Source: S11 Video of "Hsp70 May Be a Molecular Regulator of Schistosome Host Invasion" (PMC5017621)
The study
The authors add chemicals that target heat shock proteins, and other compounds, to free-swimming Schistosoma mansoni cercariae (the larvae that infect humans through skin) and film their behaviour, asking whether Hsp70 has a part in host-seeking and invasion behaviour, which they call "honing".

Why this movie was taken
Hsp70 binds and hydrolyses ATP, and its hold on client proteins depends on the nucleotide bound. Cercariae were given nucleotides in water, with no host signal. Four panels: filtered water (top left), 5 mM ATP (top right), 5 mM AMP-PNP, a non-hydrolyzable ATP analog (bottom left), 5 mM ADP (bottom right). Transmitted light, no fluorescent marker; 40× view, focused on the well bottom, so animals higher in the water are blurred or unseen. The matching figure used about 500 cercariae in 0.5 mL per well. Short clips, captured at 60 fps, at about 6 min, 32 min, 1 h 2 min and 2 h 32 min after treatment (clock bottom right); not a continuous time-lapse. No scale bar seen in the frames supplied.

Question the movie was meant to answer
Does any of these nucleotides change the position or behaviour of cercariae compared with water, and when?

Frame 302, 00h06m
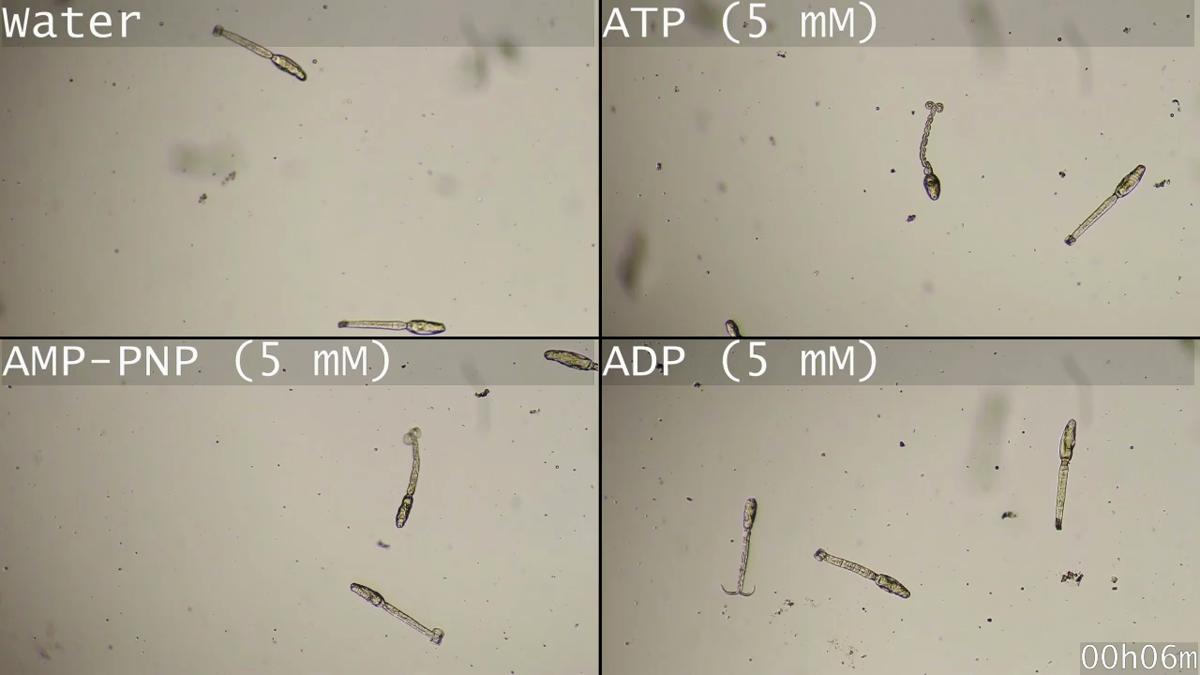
Each animal is a cercaria, a non-feeding larva living on stored glycogen: a muscular body with oral and ventral suckers and penetration glands, driven by a forked tail. Cercariae of this species typically alternate bursts of swimming, mostly tail-first, with passive sinking. Skin warmth and chemicals such as fatty acids and arginine shift them to attaching, crawling, emptying their glands and shedding the tail. Here nucleotides replace those host cues. If Hsp70's ATPase cycle helps control the switch, ATP, ADP and non-hydrolyzable AMP-PNP might act differently. Charged nucleotides cross membranes poorly, however, so any effect could start at surface proteins, including purinergic receptors, and surface enzymes may convert ATP to ADP.

At 6 minutes, no treatment has clearly brought the larvae down: about two or three lie in focus on the bottom in each well, water included, while blurred shapes show others higher up, most clearly in water, ATP and ADP. Every larva seen whole keeps its tail, so invasion-type transformation is not evident. One ATP larva has a short, rounded body and wavy tail, while an ADP larva is slender with its fork spread; such differences probably reflect ordinary muscle contraction and relaxation. A single still cannot separate resting from crawling or swimming.

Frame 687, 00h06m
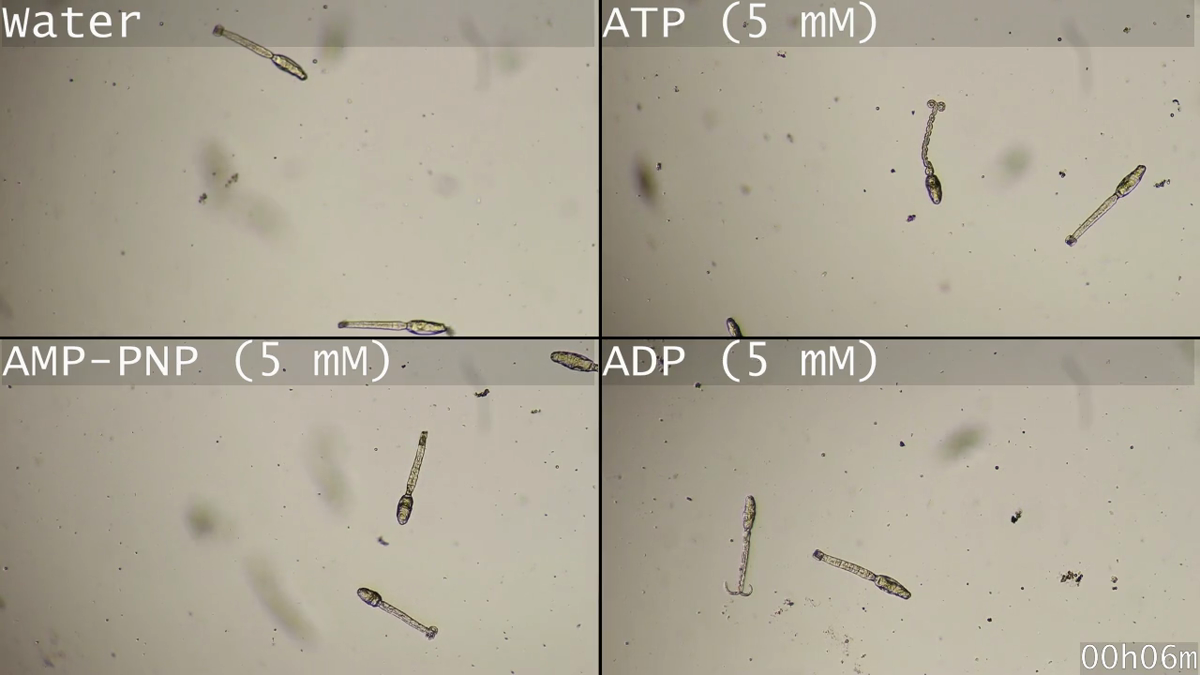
The larvae still switch between staying on the bottom and swimming, and ADP has not disabled the switch. One ADP larva that had been lying almost still throws its tail into deep bends within about a tenth of a second, then swims tail-first out of the area in just over a second. A small clump beside its path is dragged and turned, as a tail beat would do. Fast tail muscle probably powers this burst.

The larvae that stay are not inert. In AMP-PNP, the upper central animal twice draws in to about two-thirds of its length and recovers in place within about two seconds, closing its rounded tail fork, while the lower one makes one such deep cycle. An ADP neighbour shortens just as far, bends and straightens, so the movement is not peculiar to AMP-PNP, though it recurs more often there. Muscle in both body wall and tail probably drives it, perhaps while a sucker grips or probes the plastic. The ATP and water larvae on the bottom change little, but two or three animals per well cannot establish a treatment difference. Blurred larvae now pass above the AMP-PNP bottom too, so swimming persists in all four wells, and no tail is visibly shed.

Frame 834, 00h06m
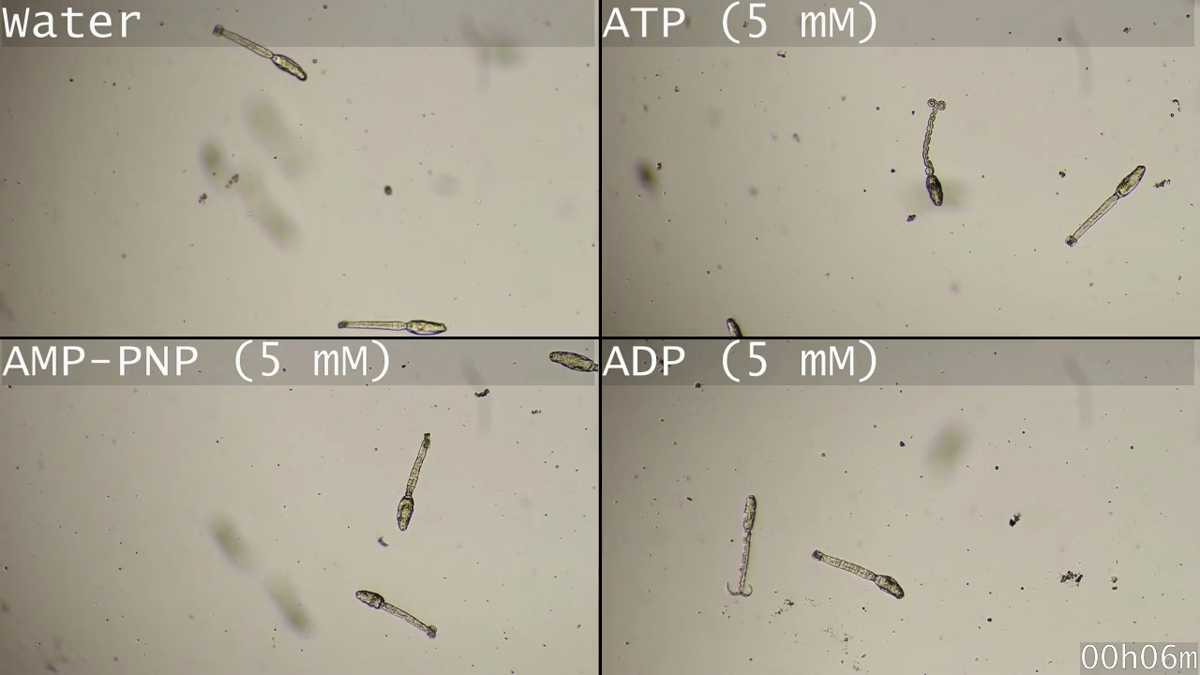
The AMP-PNP larvae stay in place while their muscles run a full shorten-and-extend cycle. The upper animal again draws in to about two-thirds of its length, mostly by compacting and darkening its tail, then recovers fully within about two seconds. Longitudinal muscle probably does the shortening, with circular muscle and internal fluid pressure restoring length. The lower animal contracts and bends later, when its neighbour has recovered, so each larva seems to trigger its own cycle rather than answer a shared jolt. Neither beats its tail or travels, so this looks more like probing or posture adjustment than swimming.

The ATP and water larvae on the bottom barely change, and the ADP larvae only flex slightly. Blurred larvae still move overhead in water, ATP and AMP-PNP, and no whole animal sheds its tail. AMP-PNP may favour this activity, but two animals in one clip cannot show that.

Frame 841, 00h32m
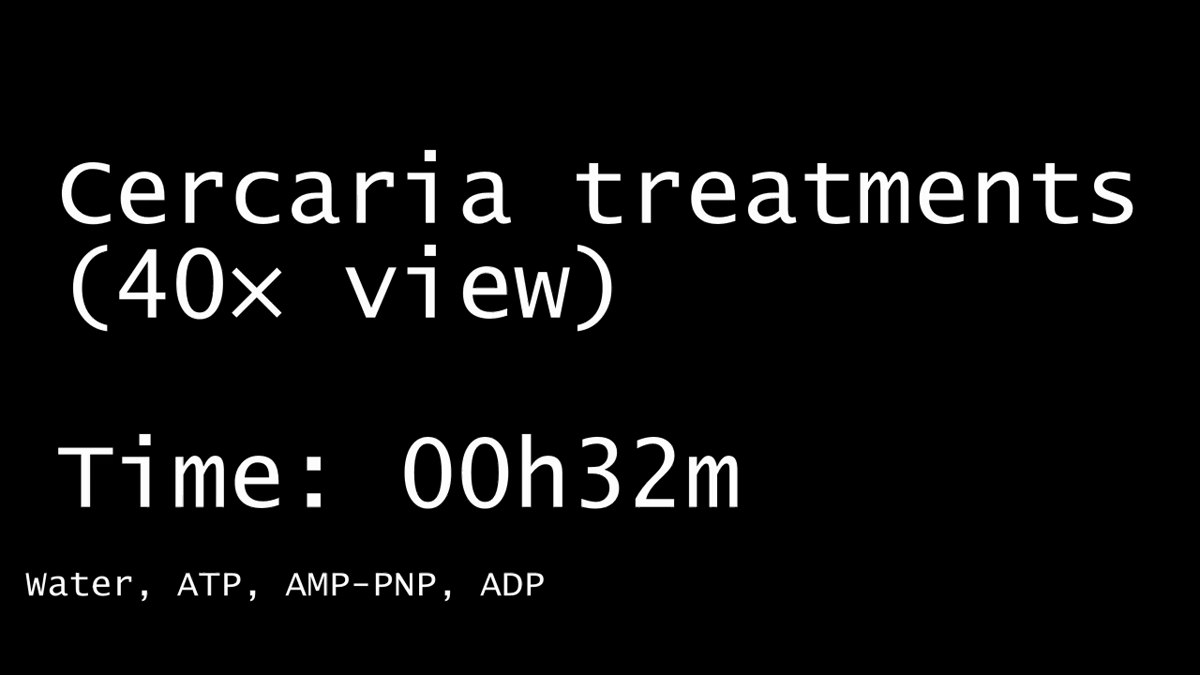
No larvae are visible at this point, because a title card marks a jump from 6 to 32 minutes, so the movie cannot show what they did in the 26 minutes between. The 6-minute clip ends with no clear treatment effect: all four wells have two or three larvae on the bottom and blurred ones higher up, and no whole animal has lost its tail.

The gap gives slower processes time to act. Surface enzymes could have converted some ATP to ADP and beyond, whereas AMP-PNP should resist cleavage at its terminal phosphate. A response shared by ATP and AMP-PNP would therefore suggest that binding is enough, at Hsp70 or at a purinergic receptor. One shared by all three nucleotides could instead come from acidity or from binding of calcium and magnesium, if the solutions were not adjusted. The key comparison at 32 minutes is how many larvae have settled relative to water.

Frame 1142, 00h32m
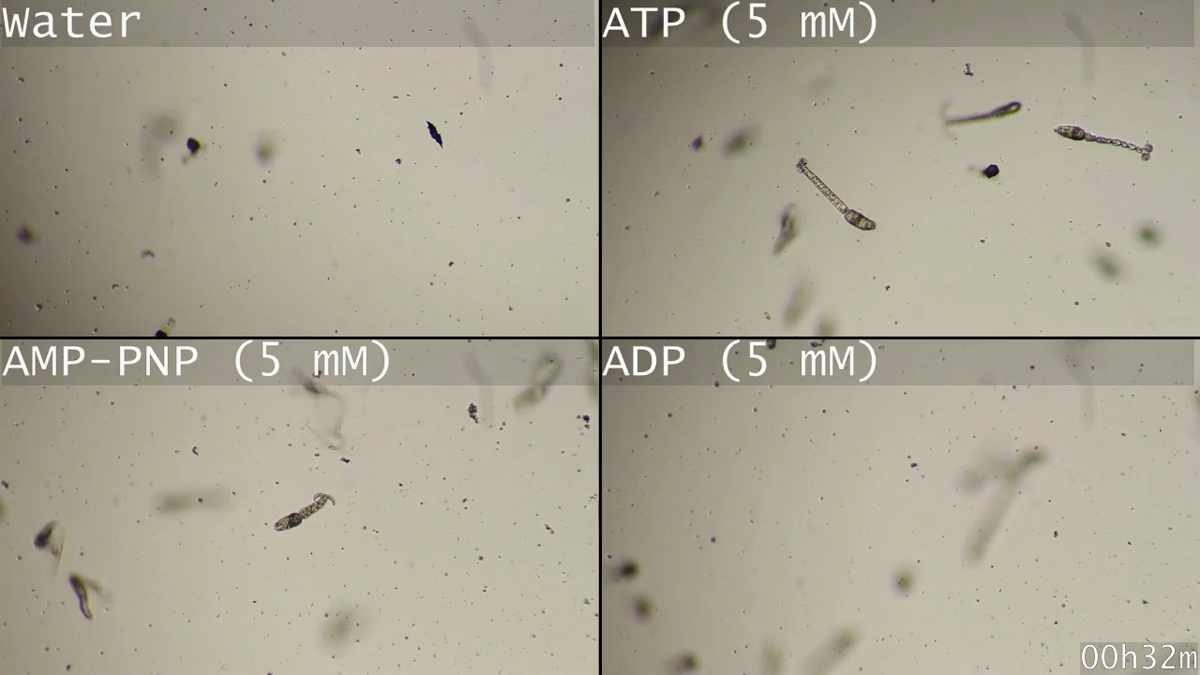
By 32 minutes a difference may be emerging: larvae lie at or near the bottom in ATP and AMP-PNP but hardly in water or ADP. Two ATP larvae are sharply in focus with long, extended tails, and at least one more is close to the focal plane. AMP-PNP has one shortened larva with a curled tail on the bottom and several just above it. ADP shows only blurred animals higher up, and water few clear larvae, its compact dark objects being ambiguous.

If this lasts, sharing between ATP and its non-hydrolyzable analog would favour binding of a triphosphate form, at Hsp70 or a purinergic receptor, over hydrolysis. Acidity or ion binding remains possible, since ADP chelates less strongly. One still with so few animals could also reflect chance swimming or local crowding.

The larvae are not paralysed: an AMP-PNP animal is smeared through a bend, probably swimming. Every clearly resolved larva keeps its tail, so transformation is still not evident.

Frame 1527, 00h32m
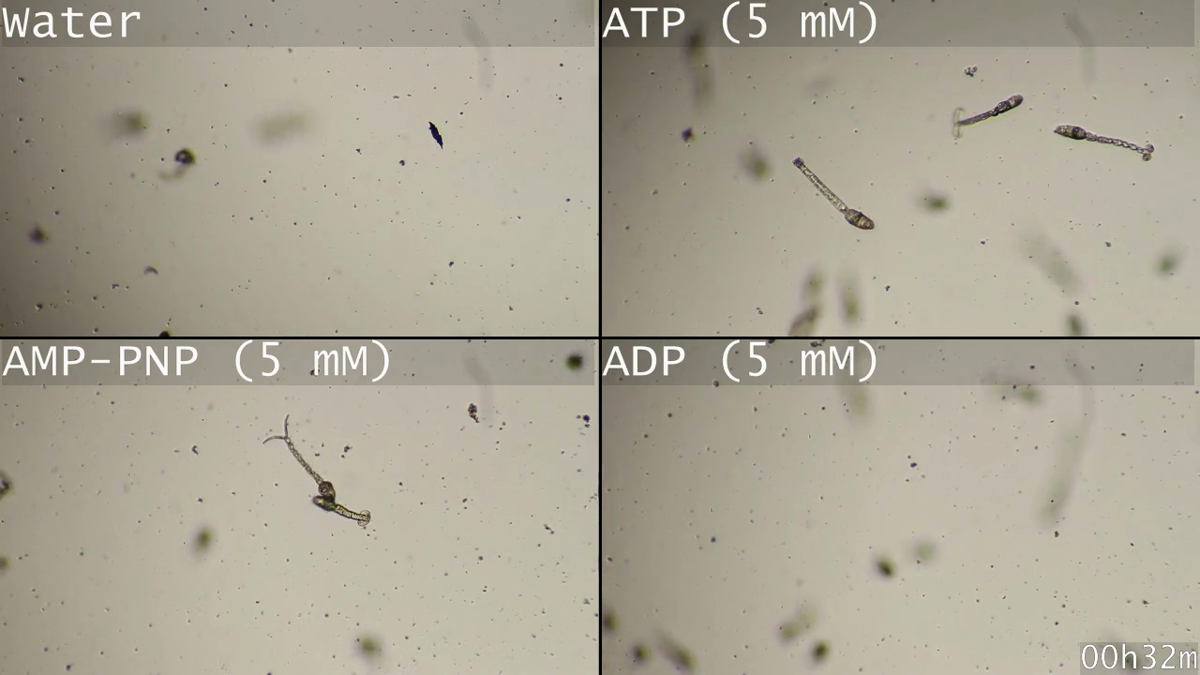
The AMP-PNP larvae are active near the bottom, not simply settled. Two near the centre repeatedly bend, curl, shorten and re-extend, with bouts of fast tail movement. They finish with their bodies touching or overlapping, one with its tail extended and fork spread. Sucker contact between them is possible, but so is chance overlap. Others toward the edge bend and largely leave the field.

ATP larvae behave differently: two hold position with only slight flexing, while a third comes into sharper focus, opening its fork on or near the bottom. A larva beside them that had been hanging end-on tips onto its side and swims off. In water, one of the compact objects I called ambiguous now shows a curved tail, so it is a larva near the bottom. Most ADP larvae remain blurred and mobile higher up, but one comes down body-first until its body almost reaches the focal plane, hangs there for about two seconds with its tail above it, then turns and swims away. ADP larvae can therefore reach the bottom, and this one did not stay.

The ATP/AMP-PNP similarity therefore concerns depth, not activity, and weakly favours triphosphate binding. No whole larva visibly sheds its tail.

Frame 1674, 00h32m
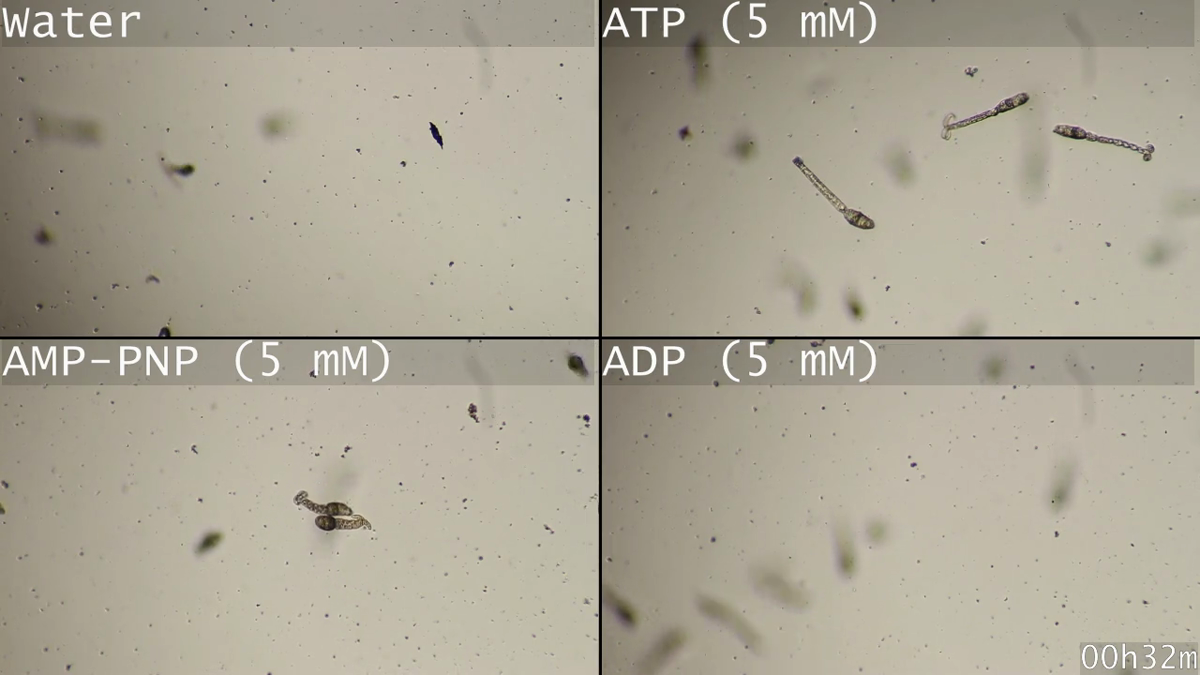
The paired AMP-PNP larvae now look attached rather than overlapping by chance. One shortens its extended tail, beats it fast enough to blur, re-extends it in a curve, straightens it and shortens again, yet its body stays against its neighbour's. A free larva would normally be propelled away, so a sucker probably grips the other animal or the plastic, though tangling is possible. The second larva changes less, so the tail programme again runs largely in one animal. Swimming muscle therefore still works, and what may have changed is whether the larva lets go.

The three ATP larvae on the bottom hold position with extended tails and only slight flexing, while blurred ones move above them. In ADP, a compact larva near focus elongates and blurs, probably rising or tilting, leaving none settled in view. The water larva stays near the bottom, moving its tail. The depth difference persists, but numbers remain small, and no larva visibly sheds its tail.

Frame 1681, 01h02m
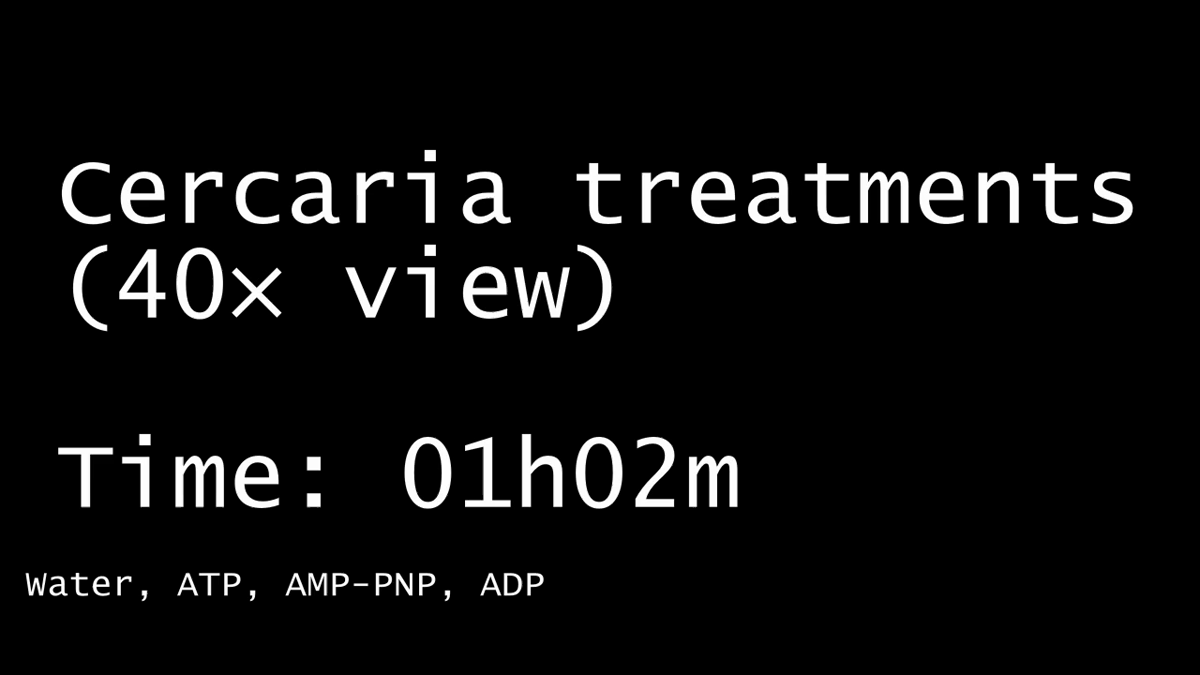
The larvae are out of view again: a title card marks the jump from 32 minutes to 1 hour 2 minutes, so nothing can be said about the half hour between. The 32-minute clip closes with three ATP larvae on the bottom, tails extended, and the AMP-PNP pair still in contact. ADP larvae remain blurred higher up, and one water larva stays low with a moving tail. Every larva resolved whole keeps its tail.

The extra time could help separate explanations. If larval surface enzymes degrade ATP, its effect might fade while AMP-PNP's persists or grows, although 5 mM is a large supply to exhaust. If ADP larvae also settle, triphosphate specificity weakens, and a slower shared response becomes more likely, though enzymes could also make some ATP from ADP. Settling in water too would point to fatigue or ageing, although cercarial glycogen usually lasts many hours.

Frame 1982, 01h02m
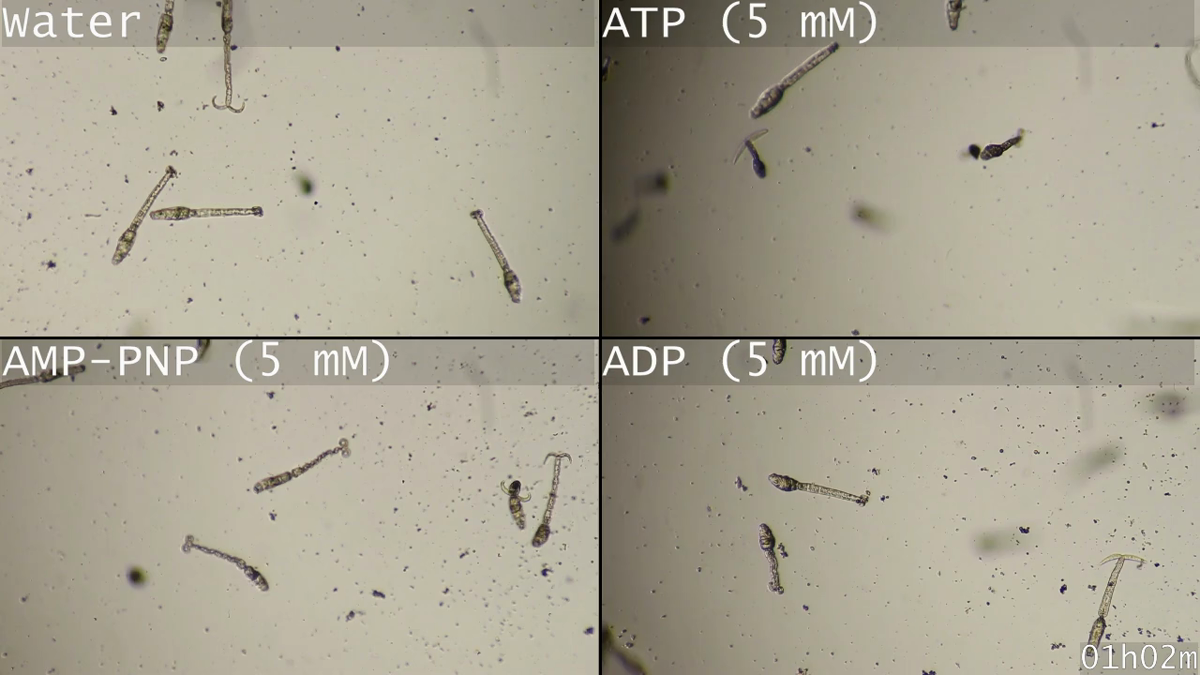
By 1 hour 2 minutes, larvae lie on or near the bottom in every well, so the depth difference suggested at 32 minutes has not held. Water now has about five in focus, close to about six in AMP-PNP, and ADP has three or four. This weakens the triphosphate-binding reading I drew from depth: chance swimming may explain it, or untreated larvae may simply rest more as time passes. Blurred animals still hang higher up in all wells, most clearly in ATP and ADP.

Posture may be worth following as well as position. The water larvae hold long, straight tails, probably relaxed, most with the fork folded. In ATP, two have short, dark, compacted bodies and tails, as does one in AMP-PNP, where two others have beaded tails ending in a tightly rolled fork; this suggests muscle contraction. ADP is mixed. The ATP larva seen at 6 minutes had the same beaded tail and rolled fork, however, so the posture is neither new nor confined to AMP-PNP. Since larvae at 6 minutes shortened and recovered within seconds, a single still cannot show sustained contraction. Every whole larva keeps its tail.

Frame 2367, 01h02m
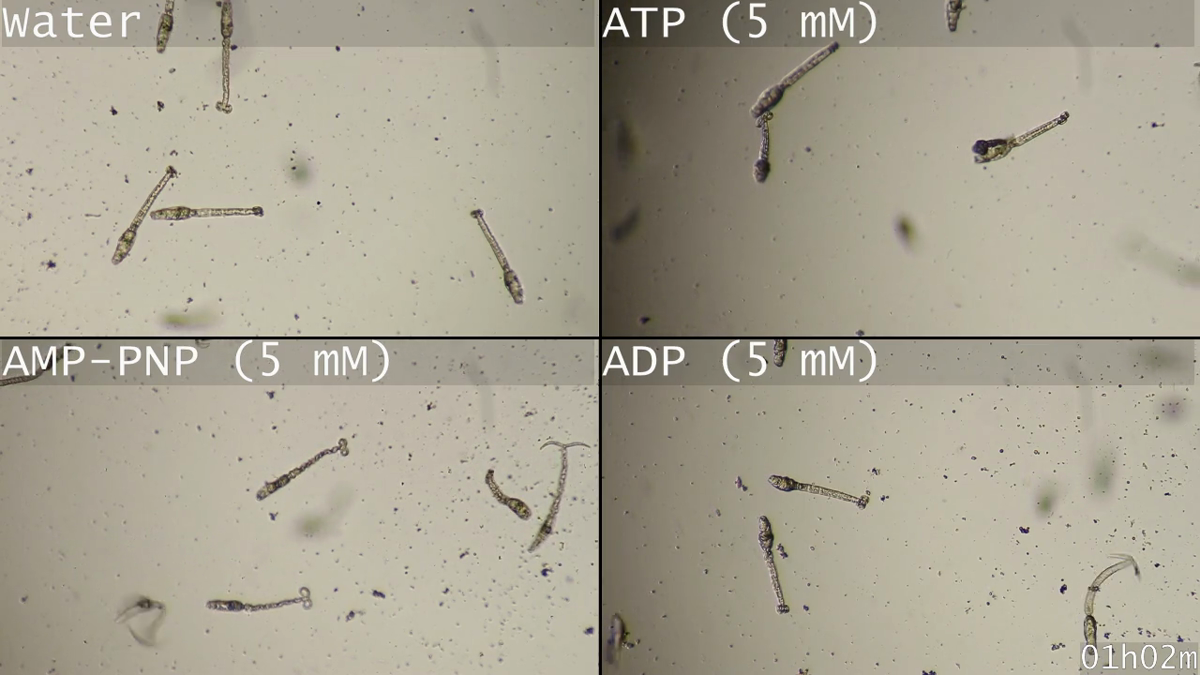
AMP-PNP larvae are again the most active, while water larvae mostly rest. One AMP-PNP animal coils its tail into a loop, reorients, then settles close by with its tail re-extended. A dark, end-on larva tips onto its side, curls and ends as a blurred loop, probably a tail beat, as a swimmer passes just above. In the neighbouring pair, one uncurls, extends until the two bodies meet, then shortens and draws back. Their muscles and swimming machinery therefore still work, but movement often brings little escape from the bottom. The upper larva twice whips its tail into a hook and straightens it, its tail still beaded and its fork rolled, so that contraction does not prevent fast bending.

Both compact ATP larvae lengthen their tails, so the contraction I noted was transient. One now touches a long neighbour; the other stays against a dark body, probably another larva. Whether suckers grip is unresolved. Resting is not stillness elsewhere: one water larva draws in and kinks its tail for about two seconds, then re-extends with its fork closed, and an ADP larva shortens to about two-thirds and recovers, while another bends its tail late. The cycle itself is therefore ordinary. Its frequency, with the tail beating, still separates AMP-PNP from water better than depth does, though numbers remain small. No tail is visibly shed.

